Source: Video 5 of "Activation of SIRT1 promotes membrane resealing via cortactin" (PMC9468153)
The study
The authors injure the plasma membrane of cultured muscle cells with a laser, follow dye entry to assess membrane resealing, and test what the deacetylase SIRT1, its activator resveratrol and the actin-binding protein cortactin do in it.

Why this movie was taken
It belongs to the SIRT1 knockdown experiment. It shows C2C12 mouse myoblasts given control siRNA for 48 h; from the order of the videos it is most likely the vehicle (DMSO) condition, paired with a resveratrol movie, but the file carries no label. Green is FM 1-43, a membrane-impermeable fluorescent dye in the medium, used to measure dye influx. The red X marks the laser injury point. Single confocal view, 100x objective. Per the methods, a 1 µm × 1 µm area was irradiated at 405 nm, 15 times over about 20 s; images were taken every 5 s for 20 s before injury and for 4 min after it. No clock or scale bar is printed.

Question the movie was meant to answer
Does FM 1-43 fluorescence change in the targeted cell after laser injury, and if so when, where and for how long?

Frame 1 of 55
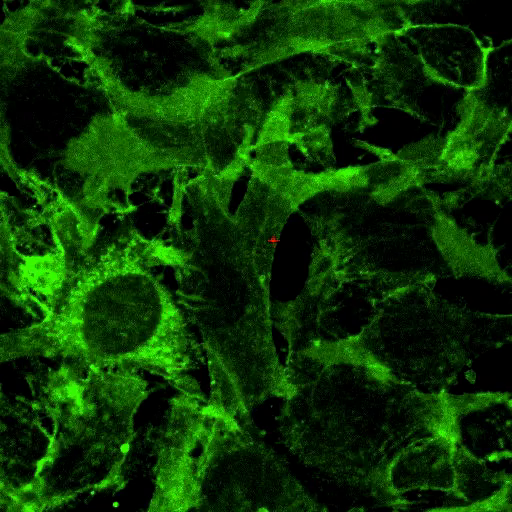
These C2C12 myoblasts are each sealed by a plasma membrane that FM 1-43 cannot cross. The dye is almost dark in water and fluoresces once it inserts into lipid, so in an intact cell it marks the outer leaflet. A hole would let it reach the much larger internal membrane pool, such as ER and vesicles, and the cell would brighten from the wound inward. Muscle cells normally reseal such tears within seconds to a minute or so, in a process triggered by calcium entry that draws on vesicle fusion, annexins and cortical actin. Since control siRNA should leave SIRT1 in place, this cell should show baseline repair, with dye entry as the readout.

The targeted myoblast appears intact, as expected before irradiation: its interior is dim, and no bright patch surrounds the injury mark, which lies at its thin margin beside a cell-free gap. Neighbours show stained edges, fine processes and broad sheets, probably membrane lying flat in the focal plane or overlapping. One neighbour differs, with bright, granular cytoplasm around a darker nucleus. Its internal membranes already hold dye, probably through earlier damage or endocytosis, so it previews what a dye-filled cell looks like but was not caused by this laser injury.

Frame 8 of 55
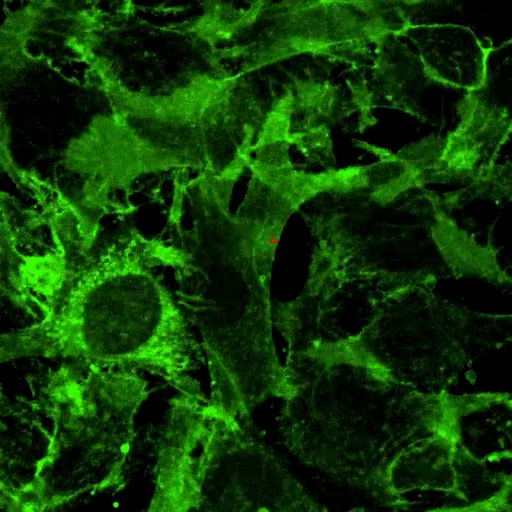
The targeted myoblast has now lost its barrier at the laser site, and FM 1-43 is entering. Its cytoplasm stayed at baseline through the first five frames, matching the planned pre-injury period. A faint glow then appears beside the mark in frame 6, strengthens sharply in frame 7, and by frame 8 makes the wound zone about twice as bright as before. If irradiation lasts about 20 s as planned, the laser may still be firing during this rise. The dye is probably passing through the tear and lighting up as it inserts into nearby ER and vesicle membranes, which would hold it close to the wound.

The patch already covers roughly a seventh of the cell, well beyond the 1 µm target, so influx explains it better than laser-induced fluorescence at the spot alone, although membrane added by local vesicle fusion could contribute. The rest of the cell, including its dim, probably nuclear region, is unchanged, as are its neighbours and the cell's margin along the gap. Calcium is presumably entering by the same route and starting repair, but a still-growing signal gives no evidence of resealing yet.

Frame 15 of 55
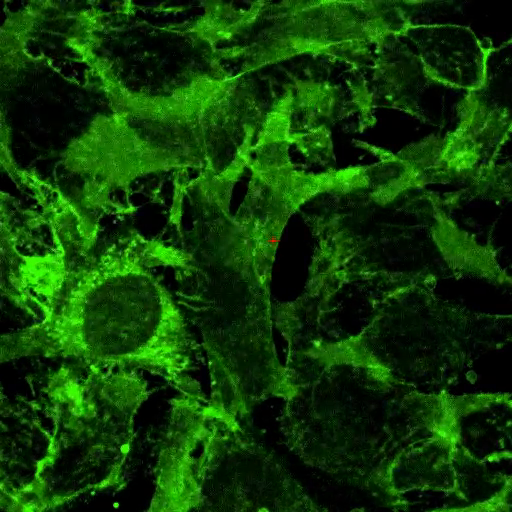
The wounded myoblast is still accumulating FM 1-43, but the zone beside the wound has already levelled off, and the stain now grows by spreading inward. At the planned 5 s interval, the wound zone stops its steep rise by about frame 12, roughly 35 s after injury, while the cytoplasm farther in keeps brightening across the wound side of the nucleus. By frame 15 about a third of the cell is stained, and bright puncta stand out around the wound. They could be ER and vesicle membranes taking up dye, or vesicles gathering for repair, as reported beneath laser wounds in control C2C12 cells [PMC6594621]. The probable nuclear area lightens slightly but stays the darkest part, and the far end of the cell changes no more than its neighbours, so the filling remains regional.

The spread does not prove that the tear is still open, because dye already inside could move between membranes after resealing. A steady wound zone could mean slower entry or local membrane near its limit, and the cell as a whole has not reached a plateau. The modest signal, far below the heavily stained neighbour's, suggests limited entry. The cell keeps its shape and its margin along the gap, with no visible blebbing or collapse.

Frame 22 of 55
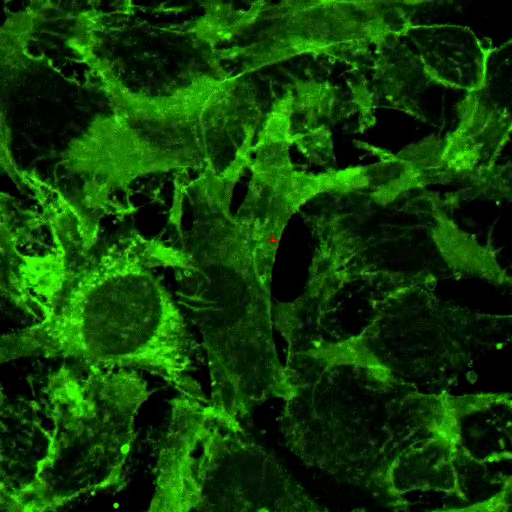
The wounded myoblast now carries FM 1-43 across the full width of its cytoplasm on the wound side of the nucleus, while the stain right beside the wound has hardly brightened since frame 15. Over about 35 s the gain is gradual and lies mostly farther in, toward the cell's opposite edge and around the nucleus, which now stands out as a dark oval. Dye is probably reaching the perinuclear ER, while the nuclear interior offers little membrane to bind it. The region beyond the nucleus has brightened only faintly.

A steady wound zone with a slowly advancing front suggests that entry has slowed and that dye already inside is moving along or between internal membranes, as expected if the tear is closing. A small persistent leak balanced by that spread, or local membrane near saturation, could look similar, so resealing remains unproven. The cell's margin along the gap holds its shape, and the neighbours show no comparable filling.

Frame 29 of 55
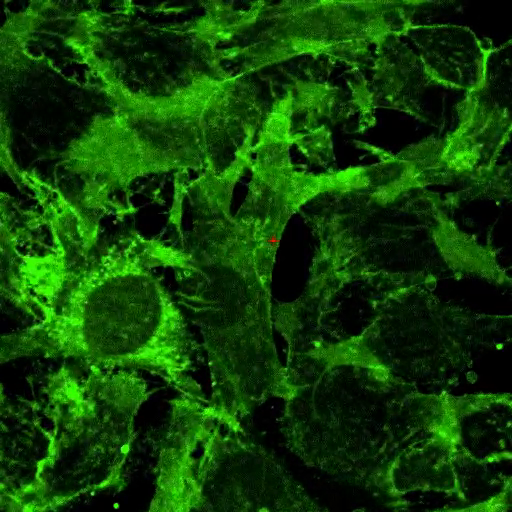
The wounded myoblast has a steady wound zone, but FM 1-43 is still reaching the rest of the cell, so only the area beside the tear is at a plateau. Over about 35 s the stain there holds or falls slightly. The cytoplasm nearer the nucleus and the opposite edge keeps brightening, the dark nuclear oval lightens a little, and the cytoplasm beyond the nucleus now rises faster than the uninjured neighbours for the first time. Nearly half of the cell is stained. Its average gain over the neighbours is only slightly smaller than in the previous interval.

Entry is much slower than in the first half minute, which fits a closing or closed tear, roughly two minutes after injury at the planned interval. The continuing gain could be dye already inside passing along the ER to fresh membrane, or a small leak. The dye-filled neighbour brightens by a few per cent rather than fading, so bleaching is not hiding a large rise. Within the wound zone, a small bright body has become distinct a short way along the margin from the mark, where none stood out before injury. It may be a dye-filled vesicle or folded membrane. How the tear closes, whether by vesicle fusion, annexins or cortical actin, cannot be seen with this dye.

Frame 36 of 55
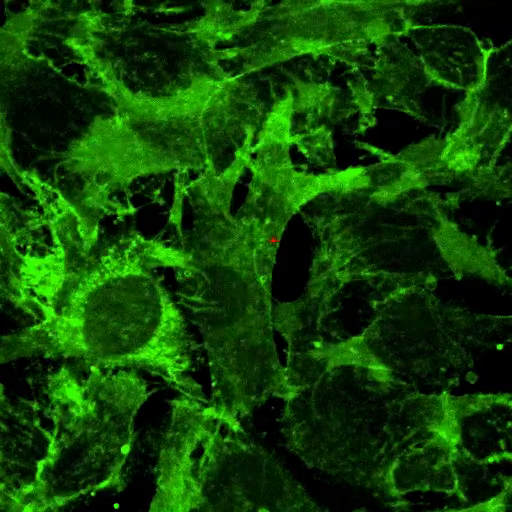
The wounded myoblast keeps gaining FM 1-43 away from the wound, about two and a half minutes after injury at the planned interval. The cytoplasm beside the wound stays level, but the nuclear area brightens by more than a quarter, and the cytoplasm around and beyond it rises too. The clearly stained share of the cell grows from just under half to about three fifths, and the dark oval stands out less. Dye is probably creeping along the ER and over the nuclear envelope, or into membrane above and below the nucleus.

The uninjured neighbours also brighten slightly, perhaps through slow uptake such as endocytosis or a small focus shift, but their gain is only a quarter to a half of that in the wounded cell's nuclear area and far cytoplasm. The late filling is therefore mostly this cell's own. An open tear would be expected to feed the wound zone first, and that zone is not pulling ahead, which favours spread of dye already inside. If its membranes are near saturation, however, a slow leak would look the same, so resealing is not shown. The small body near the wound becomes brighter still. The cell keeps its shape and its margin along the gap, with no visible blebbing or retraction, consistent with survival.

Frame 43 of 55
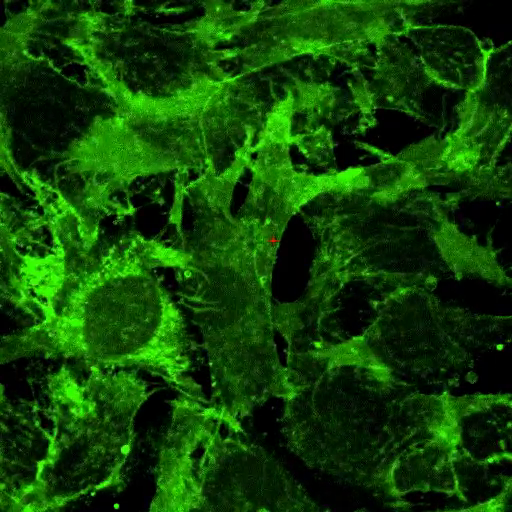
A second myoblast, about a cell length from the wound and never targeted, now starts to brighten at one spot. From frame 40 its bright sheet gains signal in a small patch, which grows over the next frames while the surrounding sheet stays near baseline. A focal start that enlarges resembles the laser wound, so its membrane may have torn spontaneously and begun admitting FM 1-43. The same spot gave a much smaller step near frame 19. Membrane folding or a burst of local endocytosis could look similar. At the wounded cell's border with the dye-filled neighbour, a small ring-like structure also brightens within a few frames.

The wounded myoblast continues its slow filling, about three minutes after injury at the planned interval. The stain beside the wound is level once the small shared rise in its neighbours is allowed for, but the nuclear area and far cytoplasm gain nearly three times as much as those neighbours. About three quarters of the cell is now clearly stained. This is probably dye spreading through ER and nuclear-envelope membranes, although a slow leak could also supply it. Retained stain does not mean that repair failed, because dye bound to internal membranes stays there after a tear closes. The cell also keeps its attachments and its margin along the gap.

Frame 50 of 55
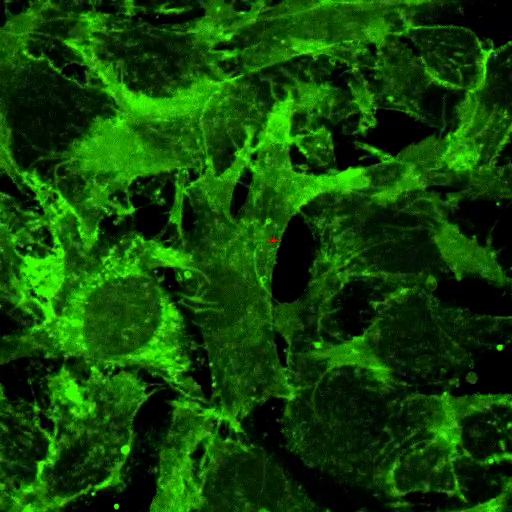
The untargeted neighbour is now filling strongly: its bright patch has widened about fivefold since frame 43, running along the cell's process and into the adjoining sheets. Spread from a point is what FM 1-43 entering through a new tear would produce, and this one shows no sign of stopping. No laser was aimed there, so fragile cells, repeated imaging or handling are possible causes, and a tear itself is not seen.

The wounded myoblast also keeps gaining dye slowly, about three and a half minutes after injury at the planned interval. Its wound zone remains level relative to the neighbours, while the nuclear area and the cytoplasm beyond it still gain more than twice as much, so the dark oval is now faint. The pace has hardly changed over the last minute and a half, so the cell as a whole has no plateau. A cluster of bright puncta persists around the wound, and the largest, a short way along the margin from the mark, is now a rounded body with a hint of a brighter rim. It was absent before injury and grew gradually. It may be a vesicle or folded membrane involved in repair or in dye uptake, but its role cannot be told from this dye. The cell stays attached and its margin intact, which fits survival.

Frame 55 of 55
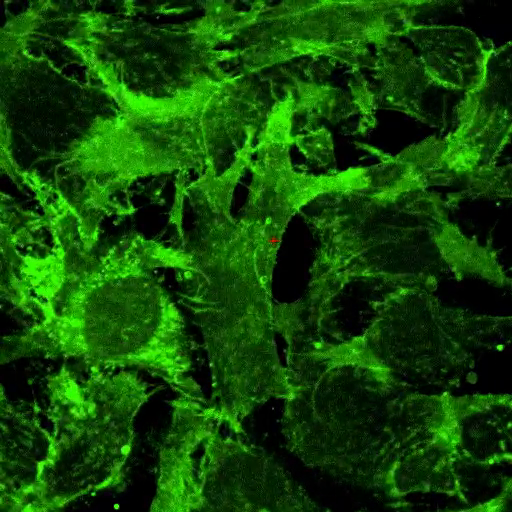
The wounded myoblast ends the recording, about four minutes after injury at the planned interval, still slowly gaining FM 1-43 away from the wound. The nuclear area and far cytoplasm brighten more than the uninjured neighbours to the last frame, more than four fifths of the cell is clearly stained, and the nuclear oval has nearly merged with the cytoplasm around it. The margin along the gap is intact and hardly moves. No bulge forms there, although earlier work reports one at repaired wounds in control C2C12 cells [PMC6594621]. The untargeted neighbour's patch keeps widening and brightening.

Over the whole movie, dye entered steeply beside the wound for about 35 s, levelled there, and then filled the rest of the cell at a slow, nearly constant pace. About a third of the cell's gain over its neighbours came after frame 29. Myoblast studies take a plateau in dye entry as repair and an unabated rise as failure [PMC7432481]; here the wound zone plateaus but the whole cell does not. The tear may have mostly closed, with dye inside reaching new membrane, or a small leak may remain. Simple redistribution within this plane is not enough, because the wound zone loses little while the rest gains. One cell cannot show SIRT1's role, and FM 1-43 does not reveal cortactin or actin.

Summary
FM 1-43 barely fluoresces in water, cannot cross an intact plasma membrane, and lights up in lipid, so a tear lets it stain the internal membranes. The control-siRNA myoblast excluded dye for the first five frames (about 20 s at the planned 5 s interval). Stain appeared beside the wound in frame 6, rose steeply, and levelled there by about frame 12, roughly 35 s after injury. By frame 15 it covered about a third of the cell, and by frame 29 nearly half, with the nucleus left as a dark oval.

The wound zone then stayed nearly level, while the nuclear area and far cytoplasm kept brightening at a slow, nearly constant pace until frame 55. By then over four fifths of the cell was clearly stained and the oval almost lost. Neighbours brightened too, but less. The cell kept its shape and attachments. The tear may have mostly closed, but closure was not seen and the whole cell reached no plateau. From frame 40 an untargeted neighbour also brightened from one spot outward.

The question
Yes, FM 1-43 fluorescence rises in the targeted cell. It starts beside the injury mark in frame 6, rises fastest to about frame 12, and spreads inward through frames 15 and 22. From then on the wound zone is nearly steady, but the nuclear region and far cytoplasm gain to the end. About a third of the cell's rise above its neighbours comes after frame 29. The stain never clears.

When and where are clear; how long is not, because the rise outlasts the movie. In myoblast assays a plateau is read as repair and a continuing rise as failure [PMC7432481], and this cell gives a mixed answer. In the next movie of the series, the injured cell's rise does flatten by the end. The late gain here could be dye reaching new membrane, a small leak, or partly slow uptake or focus shift. One cell cannot show what SIRT1 or resveratrol does.

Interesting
First, bright puncta collect around the wound, and one body a short way along the margin, absent before injury, grows from about frame 16 to the end. Vesicles gather beneath laser wounds in control C2C12 cells [PMC6594621], so this may be repair membrane, but endocytic vesicles or folds would look alike. A ring-like body at the border with the dye-filled neighbour brightens separately around frames 39 to 43. I am sure of the growth, not the identity. Z-stacks with dextran uptake and ESCRT-III or annexin markers would distinguish these.

Second, an untargeted myoblast about a cell length away brightens focally from frame 40, and its patch spreads to the end. It may have torn spontaneously, which would mean that dye filling in this culture is not always due to the laser. Membrane folding is an alternative. A second impermeant dye, a calcium reporter and fields imaged without injury would test it.

Third, most neighbours here brighten slowly throughout, whereas those in the next movie barely change. Slow uptake or focus shift could cause it, and it should be subtracted before judging late entry. Another neighbour, heavily stained before injury, stayed attached throughout. It may have survived an earlier tear, or be dying; a viability marker would tell.

